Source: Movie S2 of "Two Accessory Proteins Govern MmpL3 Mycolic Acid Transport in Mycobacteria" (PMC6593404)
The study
The authors look for proteins that associate with the membrane transporter MmpL3 in mycobacteria and test what they do, using fluorescent fusions and inducible CRISPR interference (CRISPRi) knockdown. One candidate is MSMEG_0736, a protein of previously unknown function.

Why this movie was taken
To follow living Mycobacterium smegmatis while MSMEG_0736 is being depleted. Strain MGM6433 carries a CRISPRi construct targeting MSMEG_0736, switched on by anhydrotetracycline (ATc, 250 ng/ml), added after 1 h. The cells express MalF(1,2)-mCitrine, a marker that labels the cell membrane uniformly (YFP channel, shown green, 250 ms exposure). Single panel; cells grown in a microfluidic plate at 37°C and imaged every hour for 16 h (17 frames). No clock is printed. The scale bar in the frames reads 5 µm, although the caption says 2 µm. A companion movie shows the same strain uninduced; the condition here is taken from the caption and file number, as no label in the frames confirms it.

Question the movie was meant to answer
Do growth and cell shape change over time after knockdown of MSMEG_0736 is induced, and if so how and when?

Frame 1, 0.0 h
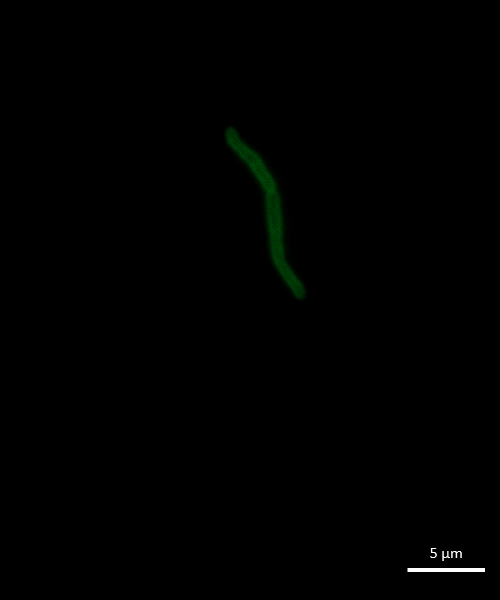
Mycobacteria build their envelope mainly at the poles. New peptidoglycan, arabinogalactan and mycolic acids are inserted near the tips, usually more at the old pole, while the side wall stays largely inert, and a mid-cell septum then divides the rod. MmpL3 supplies this process by carrying trehalose monomycolate across the inner membrane. MSMEG_0736 was picked out as an MmpL3 associate, so the experiment asks whether polar growth and rod shape survive without it. ATc will induce the CRISPRi machinery to block new transcription, but existing protein must still be diluted or degraded, so any effect should lag behind induction.

This is the baseline, an hour before ATc. MalF(1,2)-mCitrine labels the membrane evenly along a smooth, slender rod with rounded tips and no bulge or bright polar patch. Its width is not quite uniform: about 0.8 µm toward the tips and 1.0 µm in the side wall just below the kink, so modest width differences exist before any knockdown. The rod is about 12 µm by the printed bar (nearer 5 µm if the caption's 2 µm is right, which would make it implausibly thin). At the printed scale that is long for one *M. smegmatis* cell, and the kink with slight narrowing in its upper half could mark a division site, so this may be two or more sister cells still joined end to end. No clear septum is resolved, and a single bent cell remains possible.

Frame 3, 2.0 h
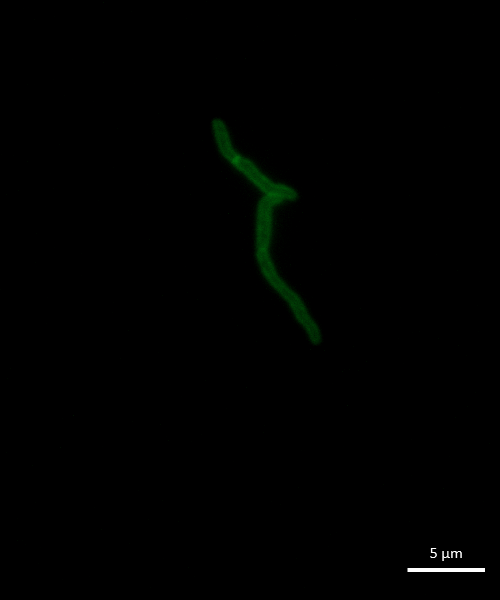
The cells are growing and dividing normally, as expected just one hour after ATc, when MSMEG_0736 made earlier should still be present. The kink was indeed a division site: by 1 h the two sisters part into a V-shaped junction, and by 2 h their new poles lie side by side, the upper one jutting past its sister. In other work *M. smegmatis* daughters snap apart in about 10 ms (PMC4999543), far too fast for hourly frames to show. Extension of these new poles and of the lower free end fits polar growth, and combined cell length rises about 1.5-fold in 2 h.

Each sister is also starting its next division, at about 7 to 9 µm long. MalF-mCitrine marks a bright band across the lower cell at 1 h, probably two membranes apposed at a septum; by 2 h it is fainter, with a bend there. A similar band then appears in the upper cell, off-centre toward its outer pole. The lower sister keeps its baseline taper, about 1.0 µm wide in the older side wall near the junction and 0.8 µm toward the growing tip; the thicker junction is probably overlapping poles rather than a bulge.

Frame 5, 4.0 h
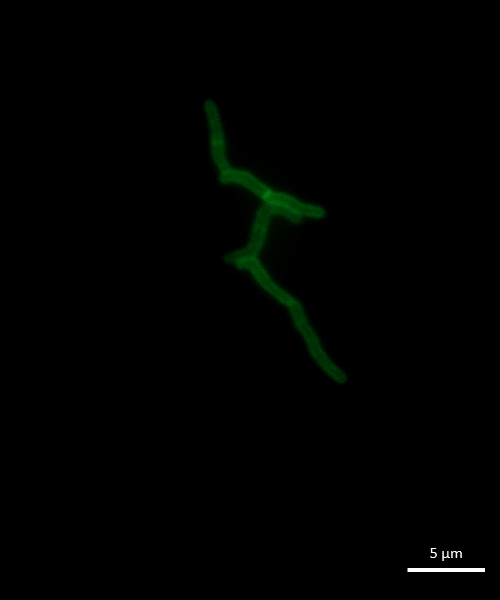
Three hours after ATc, elongation and division show no sign of failing, so enough MSMEG_0736 probably remains, or its loss has not yet become limiting. Combined cell length rises about 1.5-fold, as in the first 2 h. Both septa seen earlier complete division: the lower cell's daughters part by 3 h and the upper cell's by 4 h, making four cells. Each site goes from a MalF-mCitrine band to a bend, then a V with new poles slipping past each other, in about 2 h.

The next round has begun. The lowest cell shows a band at 3 h that becomes a bend by 4 h, and bands cross both upper daughters at 4 h; the top one is only about 5 µm long, the short product of the off-centre septum, against nearly 9 µm for the lowest cell. In the lowest cell, the stretch beyond the band to the old pole lengthens while the inner stretch hardly changes, fitting tip growth beside an inert side wall. The new poles at the junctions also extend. The third cell, built on the wider old side wall, stays about 1.0 µm wide beside 0.8 to 0.9 µm in the free end rods, with no swelling outside the overlaps.

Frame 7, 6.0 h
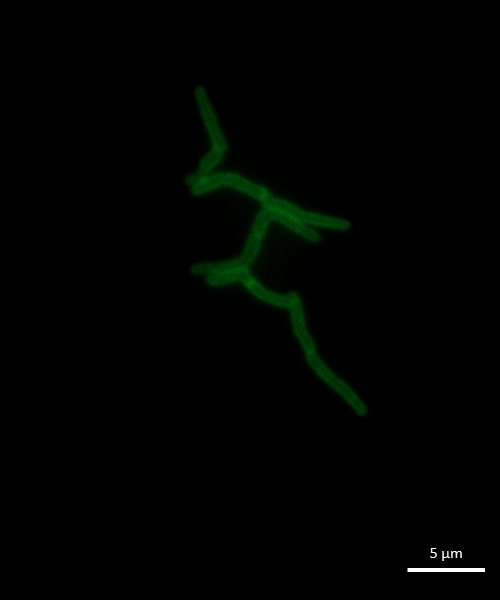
Five hours after ATc, tip growth and division still continue, so any loss of MSMEG_0736 is not yet limiting. The cells' combined size rises about 1.5-fold, the same as in the two intervals before. Even with immediate, complete repression, dilution alone would have left about a third of the original protein, which may still suffice.

Growth remains polar: paired poles at the older junctions lengthen clearly, while the side-wall stretch between them in the third cell changes little.

The lowest cell's daughters have parted by 6 h, one new pole jutting at the junction, about 3 h after the band appeared rather than 2 h. With hourly frames, one slower division is not a phenotype. The top cell folds sharply at its septum, probably parting, whereas its neighbour's site is only notched. The third cell's MalF-mCitrine band peaks at 5 h, then fades. Both lowest daughters already show new bands, and no rod swells.

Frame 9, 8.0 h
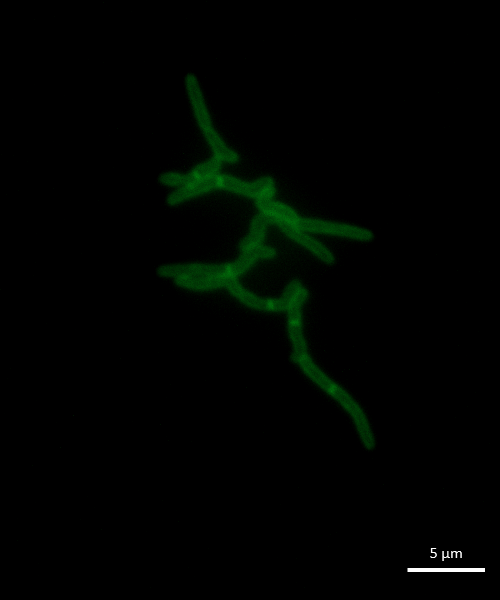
Seven hours after ATc, the cells still extend at their tips and complete divisions, so MSMEG_0736 depletion has not visibly stopped either process. The cells' combined size rises about 1.5-fold, within a few per cent of the earlier intervals. By dilution alone, about a quarter of the original protein could remain.

The top cell, its neighbour and the third cell all show parted daughters, their new poles jutting sideways at the junctions. Those divisions took roughly 3 h or more from first band, but the outermost lower site goes from band to exposed pole in about 2 h, so cytokinesis is not consistently slowing. Fresh MalF-mCitrine bands, including three along the lower chain at 8 h, indicate another round of septation.

The inner lower band seen at 6 h fades with no pole exposed there yet, as bands at other sites did before their daughters parted. Free rods stay slender; the thick, blunt junctions are probably paired poles, though early swelling could hide there.

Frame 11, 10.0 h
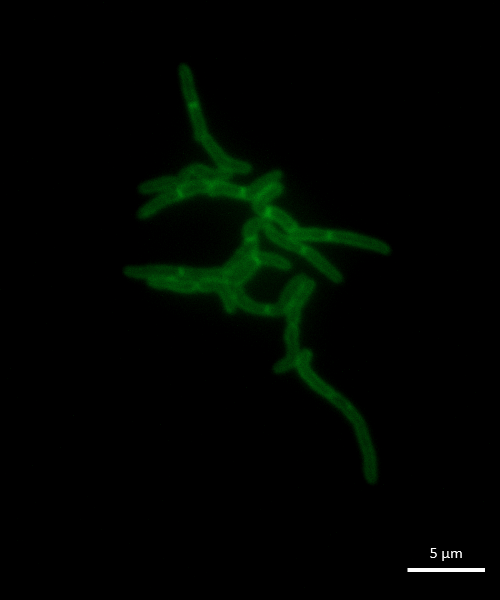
Nine hours after ATc, the cells still extend at their poles and start new septa, with at most slight easing. The whole colony still enlarges about 1.5-fold, but its two free ends lengthen only about 1.2 to 1.4-fold. One free-end chain in the uninduced companion manages about 1.6-fold over the same hours, which hints at early MSMEG_0736 limitation, with dilution alone leaving about a sixth of the protein; single chains vary too much to settle it.

Division continues. The inner lower site banded at 6 h was a real septum: it steps apart at 9 h, about 3 h after the band, and one daughter's new pole juts out and keeps growing. Poles exposed earlier along the lower chain also lengthen markedly. New MalF-mCitrine bands cross the outer top cell and both right-hand cells. Timing varies: the curved lower cell keeps its band throughout, whereas the outermost cell's band fades by 9 h without visible separation, not yet overdue.

The thick right-hand junction now resolves into bowed, adjacent rods, supporting packing rather than swelling there. The broad central junction remains unresolved, and the lowest rod measures about 0.88 µm against 0.84 µm before, too small a change to call a shape defect.

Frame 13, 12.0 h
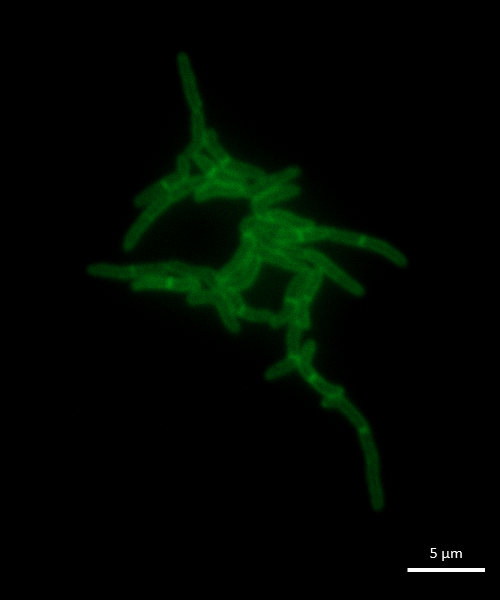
Eleven hours after ATc, the cells still extend at their tips and divide, but expansion is now easing: the colony enlarges about 1.4-fold against 1.5-fold in each earlier interval. The top cell's segment beyond its septum lengthens about 1.4-fold and the outermost lower chain 1.2 to 1.3-fold. Overlapping cells hide some growth, so the size of the slowing is uncertain. Dilution alone could leave around a ninth of the original MSMEG_0736.

The outermost lower cell's band, which had faded by 9 h, was a real division site: it thickens by 11 h, and two short poles jut out there by 12 h, about 4 h after the band. MalF-mCitrine bands cross both halves before the poles part, so septation has outpaced daughter separation; one cell cannot establish a defect. Beyond the outer new band, the tip segment still lengthens.

The curved lower cell's band fades, then a notch with a small protrusion suggests separation. The top cell's inner junction opens into diverging new poles. Exposed end rods are about 0.88 µm wide, as at 10 h, without a clear bulge, but the crowded centre remains unreadable.

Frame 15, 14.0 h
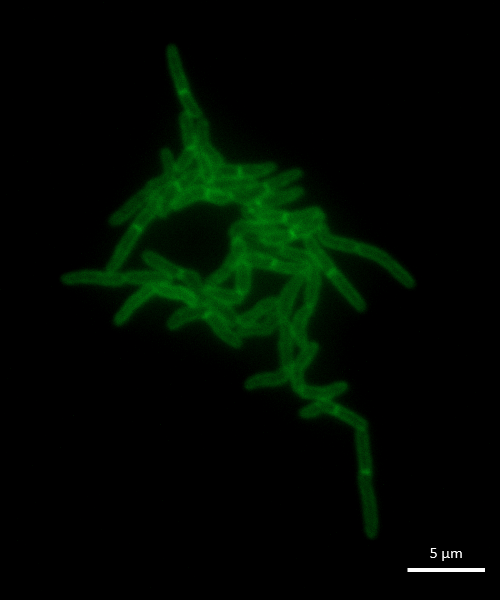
Thirteen hours after ATc, growth and division continue, but more slowly than at the start. The top and lowest end cells lengthen about 1.4-fold and the colony as a whole also enlarges about 1.4-fold, as over 10 to 12 h, against about 1.5-fold in each 2 h of the early movie. The easing has therefore persisted, though crowding may contribute.

The lowest chain's outer septum folds sharply by 13 h without clearly exposed poles, while MalF-mCitrine already marks another septum in the tip cell. The earlier stubby poles grow into short arms, direct evidence that new poles still elongate. The top cell's site opens into paired poles, and a new band forms beyond it. Junctions on the left also splay apart.

Two shape changes are emerging. The cell between the crossed arms and the fold carries a band at about 4.7 µm, its own arm included, and the top cell at about 5 µm, whereas the first sisters septated at 7 to 9 µm; the tip cell, at 7.6 µm, is still within the early range. The lowest rod also widens from about 0.88 to 0.93 µm while its edges stay equally sharp, so focus alone does not explain it. End rods in the uninduced companion stay near 0.8 µm at this time. The bowed bridging cells probably reflect confined growth. The broad, blunt right-central end could be paired poles or swelling.

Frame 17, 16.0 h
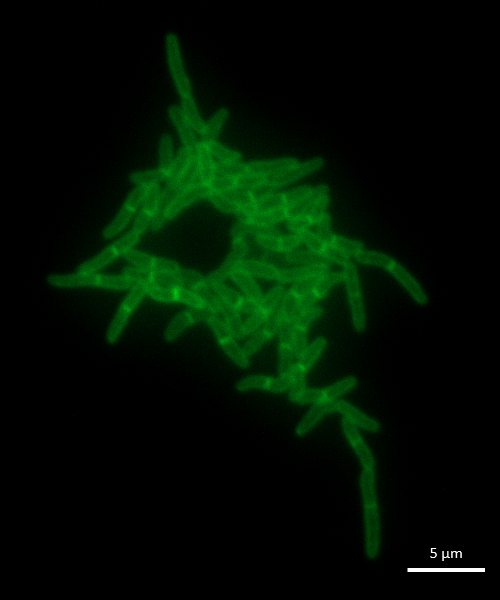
Fifteen hours after ATc, the cells still extend at their poles and divide, although dilution alone should leave only about a twentieth of the original MSMEG_0736. The lowest and top lineages lengthen about 1.3-fold, and from 14 to 15 h the colony enlarges about 17%, against 22 to 25% per hour at the start. The lower fold exposes a jutting pole by 15 h, confirming separation. The 4.7 µm cell beside it still shows its band at 15 h and folds sharply there at 16 h, with no new pole yet exposed; the poles at its two ends lengthen.

The shift toward short dividing cells gains support. The tip cell's septum becomes a bend, and MalF-mCitrine bands cross both daughters, about 4 and 6 µm long. Other exposed banded cells around the rim are also about 4 to 6 µm, whereas exposed banded cells late in the uninduced companion are about 6 to 8.5 µm. Septation is therefore outpacing elongation under induction.

The rods are also becoming stouter. The lowest rod is about 0.97 µm wide at 15 to 16 h, up from about 0.85 µm before 10 h; others range from 0.86 to 0.98 µm. Haze at 16 h adds some blur, but the widening began before it, and the companion's end rods stay near 0.8 µm despite more haze. Neither growth arrest nor clear bulging appears. The contrast fits MSMEG_0736 depletion from a stated caption condition, though protein was not measured and each condition is one field.

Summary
*M. smegmatis* grows by inserting envelope material near its poles, and MmpL3 supplies the mycolate precursors. Each rod divides across a septum, and the daughters part into a V whose new poles then elongate. MalF-mCitrine followed this cycle as membrane bands, then bends, then paired poles.

From 0 to 4 h one rod or joined pair became four cells, and total length rose about 2.4-fold. ATc, due after 1 h, would stop new MSMEG_0736 synthesis but leave old protein to be diluted, to about a third by 6 h and a twentieth by 16 h. From 4 to 8 h growth held near 1.5-fold per 2 h, a doubling time of about 3.3 h, and further divisions opened. From about 10 h expansion eased to 1.4-fold per 2 h, a doubling time of about 4.3 h over 12 to 15 h. From 12 to 16 h rods widened slightly and septa crossed shorter cells. Division continued to the end, leaving a crowded colony of short, slightly stout rods.

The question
Growth and shape both change, late and partially. There is no arrest by 16 h, 15 h after planned induction. The uninduced colony doubled in about 3.3 h over its first 9 h, matching the induced cells early on; its later total cannot be compared cleanly because neighbouring colonies merge with it, so the late slowing may partly be crowding.

The shape contrast is clearer. Induced cells first septated mostly at 7 to 9 µm, with one short daughter at about 5 µm; at 14 to 16 h most exposed banded cells were 4 to 6 µm, against 6 to 8.5 µm for late uninduced ones. The lowest induced rod widened from about 0.85 to 0.97 µm, beginning at 12 to 14 h, while uninduced end rods stayed near 0.8 µm. Part of the first induced cell was already 1.0 µm wide, so this is a modest shift, not bulging. Reduced elongation with continued septation fits weakened supply of mycolates; a review calls MSMEG_0736 essential and links it to trehalose monomycolate transport (PMC7458404). One field per condition, no protein measurement and an unreadable centre limit the attribution.

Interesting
1. Sister cells stay together at V junctions while their new poles elongate past each other, and bowed cells border a persistent gap. In other work *M. smegmatis* daughters snap apart in about 10 ms and remain joined at a hinge (PMC4999543), which would explain the pattern; the hinge itself is not visible here. Wall and mycomembrane dyes could show whether depletion alters it.

2. Septation and separation are loosely coupled. Band-to-parting time varied from about 2 to 4 h, and in the lowest chain daughters formed new septa before parting at 12 h. Wall cleavage may be the variable step. I am moderately confident, given hourly sampling. Imaging every few minutes with septal and wall markers, in both conditions, would show whether depletion matters.

3. Width seems to be remembered in the side wall. The third cell kept the first rod's 1.0 µm width while tip-grown rods were 0.8 to 0.9 µm, as expected if old wall is inert; yet late in the movie an already built stretch of the lowest rod also widened. Depletion may weaken the inert wall, or the rod may have drifted slightly in focus. Pulse-chase wall labelling with width tracking would separate the two.

